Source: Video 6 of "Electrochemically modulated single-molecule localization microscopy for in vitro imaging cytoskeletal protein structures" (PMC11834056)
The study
The authors stain purified cytoskeletal filaments with cresyl violet, a redox-active dye that is fluorescent when oxidised and non-fluorescent when reduced, and test whether an electrode potential can be used to control the dye during single-molecule localization imaging. There are no cells.

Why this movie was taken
It is a zoom-in on one polymerised rabbit muscle actin filament (0.063 mg/mL actin, 8.64 nM dye) on an indium tin oxide electrode, filmed during 32 continuous voltage cycles; a companion movie shows the same filament without cycling. Each cycle sweeps 0.0 V to −0.7 V and back at 0.1 V/s (14 s). Greyscale is cresyl violet fluorescence (594 nm excitation); dye may also be in solution and on the electrode. Single panel, 0.2 s per frame, about 448 s in all. No scale bar or clock in the frames shown.

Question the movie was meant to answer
How does the fluorescence of the dye on the actin filament behave over time while the electrode potential is cycled?

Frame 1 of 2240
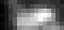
The system is a single actin filament, a two-stranded helix of muscle actin subunits about 7 nm wide, lying on a conducting surface with no motors, crosslinkers or cell around it. Here the filament is a scaffold, and what changes is its dye. Cresyl violet is a cationic oxazine, so it probably sticks to actin's acidic surface. It fluoresces when oxidised; electrons from the electrode can convert it to a dark, reduced leuco form, and reoxidation restores it. At these concentrations there are roughly 170 actin subunits per dye molecule, so even complete binding would leave the filament sparsely labelled, about one dye per half micrometre.

The experiment asks whether sweeping to −0.7 V and back repeatedly switches these dyes off and on, and whether the response survives 32 cycles despite bleaching and dye exchange with solution.

At the start, presumably near 0.0 V, at least part of the dye population is oxidised and emitting. One intense patch stands beside a dimmer, broader band against a much darker surround, which fits uneven dye occupancy along the filament. The blur spans far more than the filament's width, so this patch could be one dye or several, and dye adsorbed on the electrode cannot be excluded.

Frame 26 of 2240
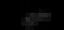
Most of the cresyl violet emission shuts off together late in this interval, as expected if the dye is reduced to its dark leuco form. Before that, the dye flickers on top of a slow loss: by 4.0 s the filament is about a tenth dimmer than at the start and its surround more than a third dimmer. The same filament filmed without cycling also starts brighter than it later is, so early bleaching or dark-state build-up probably explains part of this fade. Little emission remains by 4.8 s. If the sweep began at 0.0 V on frame 1, the drop falls between about −0.40 and −0.48 V. A window that narrow would suit a two-electron couple, as reported for the related dye resorufin (PMC6115633), but the display's black level hides dim emission and makes the fall look steeper than it is.

Faint emission persists in roughly the same band, so the filament has probably stayed in place, with a minority of dyes still oxidised or not yet reached by electrons. Bleaching or unbinding would not readily explain so abrupt and collective a loss after seconds of much slower decline, though an illumination change remains possible. The surround darkens too, so dye off the filament may also respond. Recovery on the return sweep would support reversible reduction.

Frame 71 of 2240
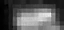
The cresyl violet on the filament finishes shutting off, stays dark, then comes back on during the return sweep, which supports reversible reduction to the leuco form and argues against bleaching as the main cause of the loss. Nothing is visible on the filament or around it from 5.6 to 10.4 s, so the leuco state is probably held through the negative extreme, although the display floor may hide weak emission. Emission is partly restored by 11.2 s (nominally −0.28 V) and near its plateau by 12.0 s (−0.20 V), then changes little to about 14 s, when most dye is probably oxidised.

The dye spends about 7 s below half brightness, centred near 7.8 s rather than at the nominal 7.0 s turn. Delayed reoxidation could cause this, but so could a sweep that began slightly under a second after frame 1, in which case both switches fall near −0.35 V. No lag can be claimed without a voltage trace.

Emission returns in roughly the same band, so the filament probably stayed attached. The brightest stretch moves briefly to the other end near 12.8 s and back, probably through blinking or dye exchange. The surround brightens too, so dye in solution or on the electrode probably contributes.

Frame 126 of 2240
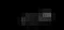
The cresyl violet on the filament goes through a second shut-off, so switching repeats. The dye still emits strongly at 17.6 s (nominally −0.36 V outward), after a brief dip at 16.0 s that is deepest at one end and probably reflects blinking. It falls to half by about 18.2 s (−0.42 V) and nothing is visible from about 19.2 to 24.0 s. That long, collective darkness again fits conversion to the leuco form.

By 24.8 s (about −0.32 V on the return) the first emission reappears, so the faint signal now seen is dye relighting rather than dye that was never reduced. Reoxidation probably begins with those molecules in best contact with the electrode, or simply where most dye is bound.

The shut-off comes at nearly the same phase as in cycle one. That reproducibility argues for control by the potential rather than chance blinking or a fault in the light. The emission reappears first and most strongly at the end that was brightest before, with a weaker patch at the other, so the filament has probably stayed attached. How much dye has been bleached can be judged only once recovery is complete.

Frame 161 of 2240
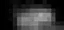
The cresyl violet on the filament recovers a second time, so the dark state in cycle two was mainly reversible reduction, not bleaching. Most emission returns between 24.8 and 26.4 s (about −0.32 to −0.16 V if cycles start every 14 s), and it strengthens further by 27.2 s. Half-recovery falls about 11.3 s into the cycle, as in cycle one, so reoxidation timing is reproducible.

As cycle three begins, one end of the filament brightens to a peak at 29.6 s while the other fades somewhat. A shared potential should not drive opposite changes, so blinking or dye exchange is more likely.

By 32.0 s (about −0.40 V) both ends have lost a good part of their emission and the surround has lost most of its signal. Emission was still high at 31.2 s, so this partial state is a moment within a steep, collective fall, which fits the start of a third reduction. The filament's band persists, with no sign of detachment.

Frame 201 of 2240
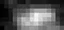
The filament's cresyl violet completes its third shut-off and third recovery. The fall caught at 32.0 s reaches full darkness by 32.8 s, on the filament and around it, and nothing is visible until after 38.4 s. The dye is therefore probably held in its leuco form through the negative extreme of the sweep.

Emission passes half its plateau near 39.0 s and is strong by 40.0 s (about −0.20 V on the return if cycles start every 14 s), so most dye is probably oxidised again. Recovery comes about 11.0 s into the nominal cycle, close to its timing in cycles one and two, so the response is reproducible.

Emission regains its earlier plateau, giving no sign yet of cumulative bleaching, although fresh dye binding from solution could mask some loss. The brightest stretch now lies nearer the middle of the filament's band, probably because different dyes are emitting, through blinking, exchange or uneven reoxidation. The surround brightens too, so off-filament dye probably still contributes. The band returns in place, consistent with a filament that remains attached.

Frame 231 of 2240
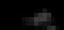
The filament's cresyl violet shuts off again, abruptly, early in cycle four, consistent with another reduction to the leuco form. Emission stays strong through the nominal 0.0 V turn at 42.0 s, with bright stretches shifting along the filament. It is still high at 44.8 s (about −0.28 V), passes half near 46.0 s (−0.40 V) and has largely collapsed moments later. Most of the visible loss takes about a second.

Half-loss comes about 4.0 s into the nominal cycle, against 4.4 s in cycle one, and the last recovery also came slightly earlier than the first two. Easier reduction should bring shut-off forward but delay recovery, so the simpler reading is that the real cycle is slightly shorter than 14 s in movie time. The potentials quoted here are therefore approximate.

Weak emission remains from the middle toward one end, and from a patch beside it, probably from dyes not yet reduced. The surround darkens too, so off-filament dye probably responds, although an illumination change is not excluded.

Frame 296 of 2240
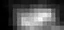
The filament's cresyl violet finishes its fourth shut-off and switches back on, so that loss was again mainly reversible reduction, not bleaching. Nothing is visible from about 47.2 to 52.0 s. Emission returns steeply, passing half its plateau near 53.1 s (nominally −0.29 V on the return), and is intense by 54.4 s (−0.16 V). This strong recovery gives no sign of net dye loss, although exchange with solution could replace bleached molecules.

Emission then stays high through the turn into cycle five. It evens out along the filament by 56.8 s as its brightest stretch dims, rises to a peak near 58.4 s with the other end now bright, and is somewhat weaker by about 59 s. Shifts of this kind between the ends fit blinking or exchange better than a shared potential, while the last decline could also be the first reduction.

At about 59 s (−0.30 V outward) the dye is still mostly lit, as it was at this phase in cycle four, so shut-off timing is close to the last one. The emitting band returns in place, so the filament probably remains attached, and the brighter surround suggests off-filament dye recovers too.

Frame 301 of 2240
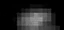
The filament's cresyl violet begins its cycle-five shut-off, probably as electrons from the electrode convert part of the oxidised dye to the leuco form. Emission falls along the whole filament between about 59.2 and 60.0 s (nominally −0.32 to −0.40 V outward). A collective drop this fast, at a phase where earlier cycles also dimmed, fits reduction better than independent blinking or bleaching, though recovery must confirm it.

The conversion is caught part way. The middle of the filament stays brightest while one end fades more, probably because of uneven dye occupancy, local environment or contact with the electrode. The surround has already dropped almost to black, so off-filament dye may be responding, although weak signal falls below the display floor sooner than bright signal.

Half-loss comes about 3.9 s into the nominal cycle, very close to the 4.0 s of cycle four. The shut-off is therefore regular, and the slight advance from cycle to cycle still fits a real period a little under 14 s.

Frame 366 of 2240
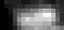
The filament's cresyl violet finishes shutting off in cycle five and then recovers, confirming that the dimming at 60.0 s was mainly reversible reduction. The dye is dark from about 60.8 to 65.6 s, on the filament and around it. A faint glow at 66.4 s opens a steep return that passes half near 66.9 s and brings the whole band back by 68.0 s (nominally −0.20 V on the return), so reoxidation timing remains reproducible.

The dye does not settle after the turn. It stays at a moderate level to 70.4 s, then strengthens by 72.8 s, most intensely toward one end and in a smaller patch toward the other. That is about −0.28 V outward, so reduction has not visibly begun. The surround also brightens over the same stretch, though not in step, so a shared change in light, focus or dye supply is not excluded. Blinking or dye exchange probably explains the uneven pattern along the filament; the negative electrode drawing in cationic dye before reduction is a more speculative possibility.

Peak emission gives no sign of cumulative bleaching, although fresh dye could mask it, and the filament probably remains attached.

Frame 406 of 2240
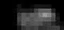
The filament's cresyl violet goes through a sixth reduction and begins to reoxidise. Emission is strong at 72.8 s (nominally −0.28 V outward), about half gone by 73.7 s, and no longer visible at 74.4 s (−0.44 V), on the filament or around it. The darkness lasts until 80.0 s, so the dye is probably held almost entirely in the leuco form through the negative extreme, as in earlier cycles, although the display floor may hide weak emission.

By 80.8 s, near −0.32 V on the return, the filament is partly relit. The dark phase is centred close to 7.2 s into the nominal cycle, near the sweep's turning point, so reduction and reoxidation occur at similar potentials and the small remainder can be a timing offset rather than delayed reoxidation.

The brightest patch reappears near the end that was brightest before, so resident dye at that site has probably switched back on, though replacement there is possible. The filament apparently stays attached. The surround is still mostly dark, probably because its weaker signal has not yet risen above the display floor.

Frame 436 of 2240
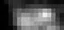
The filament's cresyl violet completes its sixth recovery in a rapid step, then plateaus, as expected once most of the leuco dye has been reoxidised. Nearly all the remaining gain comes between 80.8 and 81.6 s (nominally −0.32 to −0.24 V on the return). Reoxidation is therefore about as abrupt as shut-off, and it falls in a similar range of potential, which fits a dye population that follows the slow sweep closely.

Emission stays high through the turn into cycle seven at 84.0 s, while the brightness shifts modestly along the filament, probably through blinking or exchange. By about 87 s (−0.30 V outward) the middle has dimmed somewhat, but the end patch that led the recovery remains bright. This may be the onset of reduction, though it is close to earlier flicker. The long dark phase of cycle six left no obvious loss of emitting dye, and the filament probably remains attached.

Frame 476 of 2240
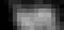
The filament's cresyl violet completes a seventh shut-off and is already largely emitting again late in cycle seven. Emission falls to half near 87.6 s, is almost gone by 88.0 s and is dark from 88.8 to 93.6 s; it then reappears by 94.4 s and is strong at about 95 s (nominally −0.30 V on the return). The dimming at about 87 s was therefore probably the start of reduction.

At this same return phase the dye was mostly dark in cycle two and partly lit in cycle six. Shut-off has also moved earlier in the nominal cycle, by about 0.8 s since cycle one. Both edges advancing together points to a real period slightly under 14 s rather than to a change in the dye's chemistry, and because reoxidation is steep, a few tenths of a second make a large difference to how bright the filament looks.

The end patch that led the last recovery has lost its excess brightness, leaving emission more even along the filament. Its dye may still be reduced, blinking, bleached or replaced. The band returns in place, so the filament probably remains attached.

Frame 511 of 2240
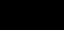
The filament's cresyl violet shuts off in cycle eight, again with no visible residual emission, as expected if nearly all the dye is driven to the leuco form. Emission rises unevenly through the turn at 98.0 s and is strongest around 98.4–99.2 s, with one end and the adjoining stretch brightest. It is still substantial at 100.8 s (nominally −0.28 V outward), passes half near 101.4 s, and is gone at about 102 s (−0.40 V), on the filament and around it. Earlier dark phases were just as complete and lasted several seconds, so a lost frame is unlikely, though the display floor could still hide a few emitters.

Half-loss now comes about 3.4 s into the nominal cycle, about a second earlier than in cycle one, and recoveries have moved earlier too. Easier reduction should delay reoxidation, so a period slightly under 14 s fits better. The strong pre-shut-off emission shows no obvious bleaching, barring replacement by fresh dye.

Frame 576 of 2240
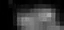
The filament's cresyl violet recovers an eighth time and then starts to fade in cycle nine, so the complete cycle-eight shut-off was mainly reversible reduction. The dye is still dark at about 108 s, already substantially lit by 108.8 s (nominally −0.32 V on the return), and higher by 110.4 s; at 112.8 s, just after the turn, it is strongest in the end patch seen before. By about 115 s (−0.30 V outward) the whole band has dimmed and the surround has lost most of its signal, probably because reduction is starting; one shared decline fits this better than independent blinking.

Both switches again come slightly earlier in the nominal cycle, as expected if the real period is a little under 14 s, or the frame interval a little over 0.2 s. Reoxidation and the next reduction pass their half-way points at nearly the same nominal potential, about −0.34 and −0.33 V. The dye therefore seems to follow the slow sweep closely, although the unrecorded sweep start leaves any small lag unresolved.

The strong peak shows no obvious bleaching, unless fresh dye is compensating.

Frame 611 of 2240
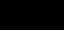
The filament's cresyl violet finishes its cycle-nine shut-off and stays fully dark for the rest of this interval, so the shared dimming at about 115 s was the start of reduction. Emission passes half near 115.3 s and nothing is visible from 116.0 s to about 122 s, on the filament or around it, so off-filament dye is probably reduced too.

The darkness spans the sweep's negative extreme and continues as the potential climbs back to about −0.40 V, so the dye apparently stays leuco until it reaches less negative values. Such sustained darkness cannot be a lost frame, although the display floor may hide weak emission.

In cycle eight the dye was likewise dark at this phase and relit only a few tenths of a second later in the nominal cycle, so nothing here departs from the regular rhythm. Whether the dye and filament survived this phase awaits the next recovery.

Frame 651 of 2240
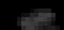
The filament's cresyl violet recovers a ninth time and is then reduced again in cycle ten, so the long darkness ending near 122 s was mainly reversible leuco formation, not lost dye. Reoxidation is steep: emission passes half near 122.5 s and is back along the whole band by 123.2 s (nominally −0.28 V on the return). One end peaks near the 0.0 V turn (about 126 s), then fades as the other brightens by 127.2 s, probably through blinking or exchange, because a shared potential should not drive opposite changes.

Emission is somewhat lower by 128.8 s (−0.28 V outward) and mostly gone at about 130 s (−0.40 V), on the filament and around it. Both switches pass their half-way points at about −0.33 to −0.35 V, with no lag resolved, which fits electron transfer that keeps up with the sweep. The faint emission left along the band is probably dye caught before reduction is complete; the timing of this shut-off continues the slow advance of earlier cycles.

The strong peak shows no obvious bleaching, barring replacement, and the filament probably remains attached.

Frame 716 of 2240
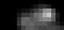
The filament's cresyl violet recovers a tenth time and begins another reduction in cycle eleven, so the cycle-ten loss was again mainly reversible leuco formation. After full darkness from 130.4 to 135.2 s, the dye is only faintly relit at 136.0 s (nominally −0.40 V on the return), passes half near 136.3 s, emits strongly along the whole band by 138.4 s (−0.16 V), and peaks at 140.8 s, just after the turn. That peak shows no obvious bleaching, barring replacement by fresh dye.

By about 143 s (−0.30 V outward) the filament has dimmed and its surround is almost dark, as at this phase in cycle nine, which suggests that reduction is well under way. Dye near one end stays brightest, at nearly twice the level of the other end, perhaps because it contacts the electrode less well or sits in a different local environment, though blinking could do the same.

Recovery again comes slightly earlier in the nominal cycle than before, in line with a real period just under 14 s. The band stays in place, so the filament probably remains attached.

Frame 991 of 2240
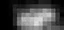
The filament's cresyl violet switches off and back on four more times, in cycles eleven to fourteen, and is emitting strongly in cycle fifteen, so the redox response survives repeated reduction. Half-loss falls near 143.3, 157.0, 170.9 and 184.8 s and half-recovery near 150.1, 164.0, 178.0 and 191.6 s. The intervals are therefore almost constant at about 13.9 s, with roughly 7 s below half brightness each time, as expected if the potential sets the rhythm.

In each dark phase nothing remains visible, on the filament or around it, so the leuco state is probably held through the sweep's negative extreme. In cycle fourteen the dye is bright at 184.0 s (nominally −0.20 V outward), almost dark at 185.6 s, and begins to relight at 191.2 s with a faint glow that is strongest in the middle, probably from dyes reoxidising first. The whole band is bright again by 192.8 s (−0.32 V on the return). The steady advance of both edges against a 14 s count fits a small timing mismatch rather than changing chemistry.

Each strong recovery shows no net bleaching, though fresh dye could compensate. By about 198 s (−0.20 V outward) the filament and especially its surround have dimmed, perhaps as reduction begins.

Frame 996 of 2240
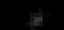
The filament's cresyl violet shuts off in cycle fifteen, probably as most of it is reduced to the leuco form, so the modest dimming at about 198 s was probably the onset. Strong emission collapses along the whole band and in its surround within about a second, passing half near 198.8 s and nearly gone at about 199 s (nominally −0.30 V outward). Independent bleaching or blinking would not readily produce so collective a loss, but recovery must confirm that it is reversible.

This is the earliest shut-off seen in the nominal cycle. Half-loss comes about 2.8 s in, against 4.4 s in cycle one, an advance of 1.6 s over fourteen cycles. Because recovery has also come steadily earlier, a timing mismatch of about 0.12 s per cycle fits better than easier reduction.

The faint remainder lies near the middle, where emission was among the brightest at about 198 s and where the first glow of the last recovery appeared. More dye there, or a few molecules that reduce late and reoxidise early, could explain it.

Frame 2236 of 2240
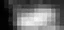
The filament's cresyl violet keeps switching to the end of the movie and is strongly emitting at about 447 s. From the dark state near 199 s it recovers eighteen times and shuts off seventeen more times, about every 13.9 s, with nothing visible in each dark phase and a strong plateau after each. The cycle-fifteen shut-off was therefore reversible, and so were all those that followed.

The last dark phase runs from about 434.5 to 441.5 s. With the cycle slightly shorter than 14 s in movie time, the thirty-second sweep has probably just ended, so the bright dye now seen is probably oxidised and resting near 0.0 V.

Plateau emission varies by only a few percent from cycle to cycle and shows no decline, and it is now high and fairly even along the band. When the same filament is filmed without cycling, it never goes dark and dims slightly over the same span. Resident dye probably survived repeated reduction, although replacement from solution could have offset bleaching. Emission returns in broadly the same place, so the filament probably stayed attached. The surround is also lit, so off-filament dye probably contributes.

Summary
Cresyl violet on the actin filament acts as a redox switch, fluorescent when oxidised and dark in the leuco form; actin is only the scaffold. The dye emitted from the start, dimmed slightly, shut off near 4.4 s, went fully dark, and had largely recovered by 12 s. It then repeated this with great regularity: 32 dark phases, each followed by recovery, at intervals of 13.88 s with a scatter under 0.1 s. It spent about 7 s, half of each cycle, below half brightness, and nothing was visible in any dark phase. The display's black level exaggerates this: in a companion recording under the same cycling whose display keeps more dim signal, filament emission falls over several seconds and about 5% remains at its darkest. The rhythm is slightly faster than the stated 14 s, so the frame interval is probably nearer 0.202 s and the quoted potentials are approximate. Emission was still strong at 447 s in much the same band, so the filament probably stayed attached.

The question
The filament's dye fluorescence switches off and on with each potential cycle, with no decline in its plateau over about 448 s. Frames 1–26 show shut-off, frame 71 recovery, frame 406 partial relighting, frame 611 complete darkness and frame 2236 strong late emission. The uncycled movie of the same filament supplies the control: its dye flickers but never goes dark, and after the first 20 s it dims by roughly a tenth, so the periodic switching needs the cycling. The plateau in the cycled movie does not dim, which hints that time spent reduced spares the dye, but the display scales differ and the cycled dye is lit only half the time. Fresh dye may also replace bleached molecules. If the sweep began just under a second after frame 1, both switches sit near −0.35 V with no resolved lag; without a voltage trace, exact potentials and any lag stay open.

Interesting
1. Dye around the filament switches almost together with filament dye, going dark about 0.4 s sooner and returning about 0.5 s later. Weak signal crossing the display floor could produce that whole difference. Actin binding may therefore barely shift the redox potential, or blurred filament light and electrode-bound dye may mix. Compare bare electrode, filament and distant background in raw, unclipped images against a recorded voltage.

2. The brightest stretch moves along the filament between and within oxidised phases (frames 1, 201, 2236), sometimes with opposite changes at the two ends (29.6 s). Brightness also shifts along the filament in the uncycled movie, though less strongly, so voltage is not required; exchange or blinking of few dyes is likely. Wash out free dye and localise molecules across cycles: fixed sites favour resident dye.

3. Brightness drifts in different directions under different conditions: steady plateau here, slow dimming without cycling, and a rise of about 16% in the plateau of the companion cycled recording. Slow recruitment of cationic dye to the filament or electrode during cycling could offset or exceed bleaching, but focus and lamp drift could also contribute. Confidence is low. Add reference beads, vary dye concentration, and hold the potential at fixed values that keep the dye oxidised.

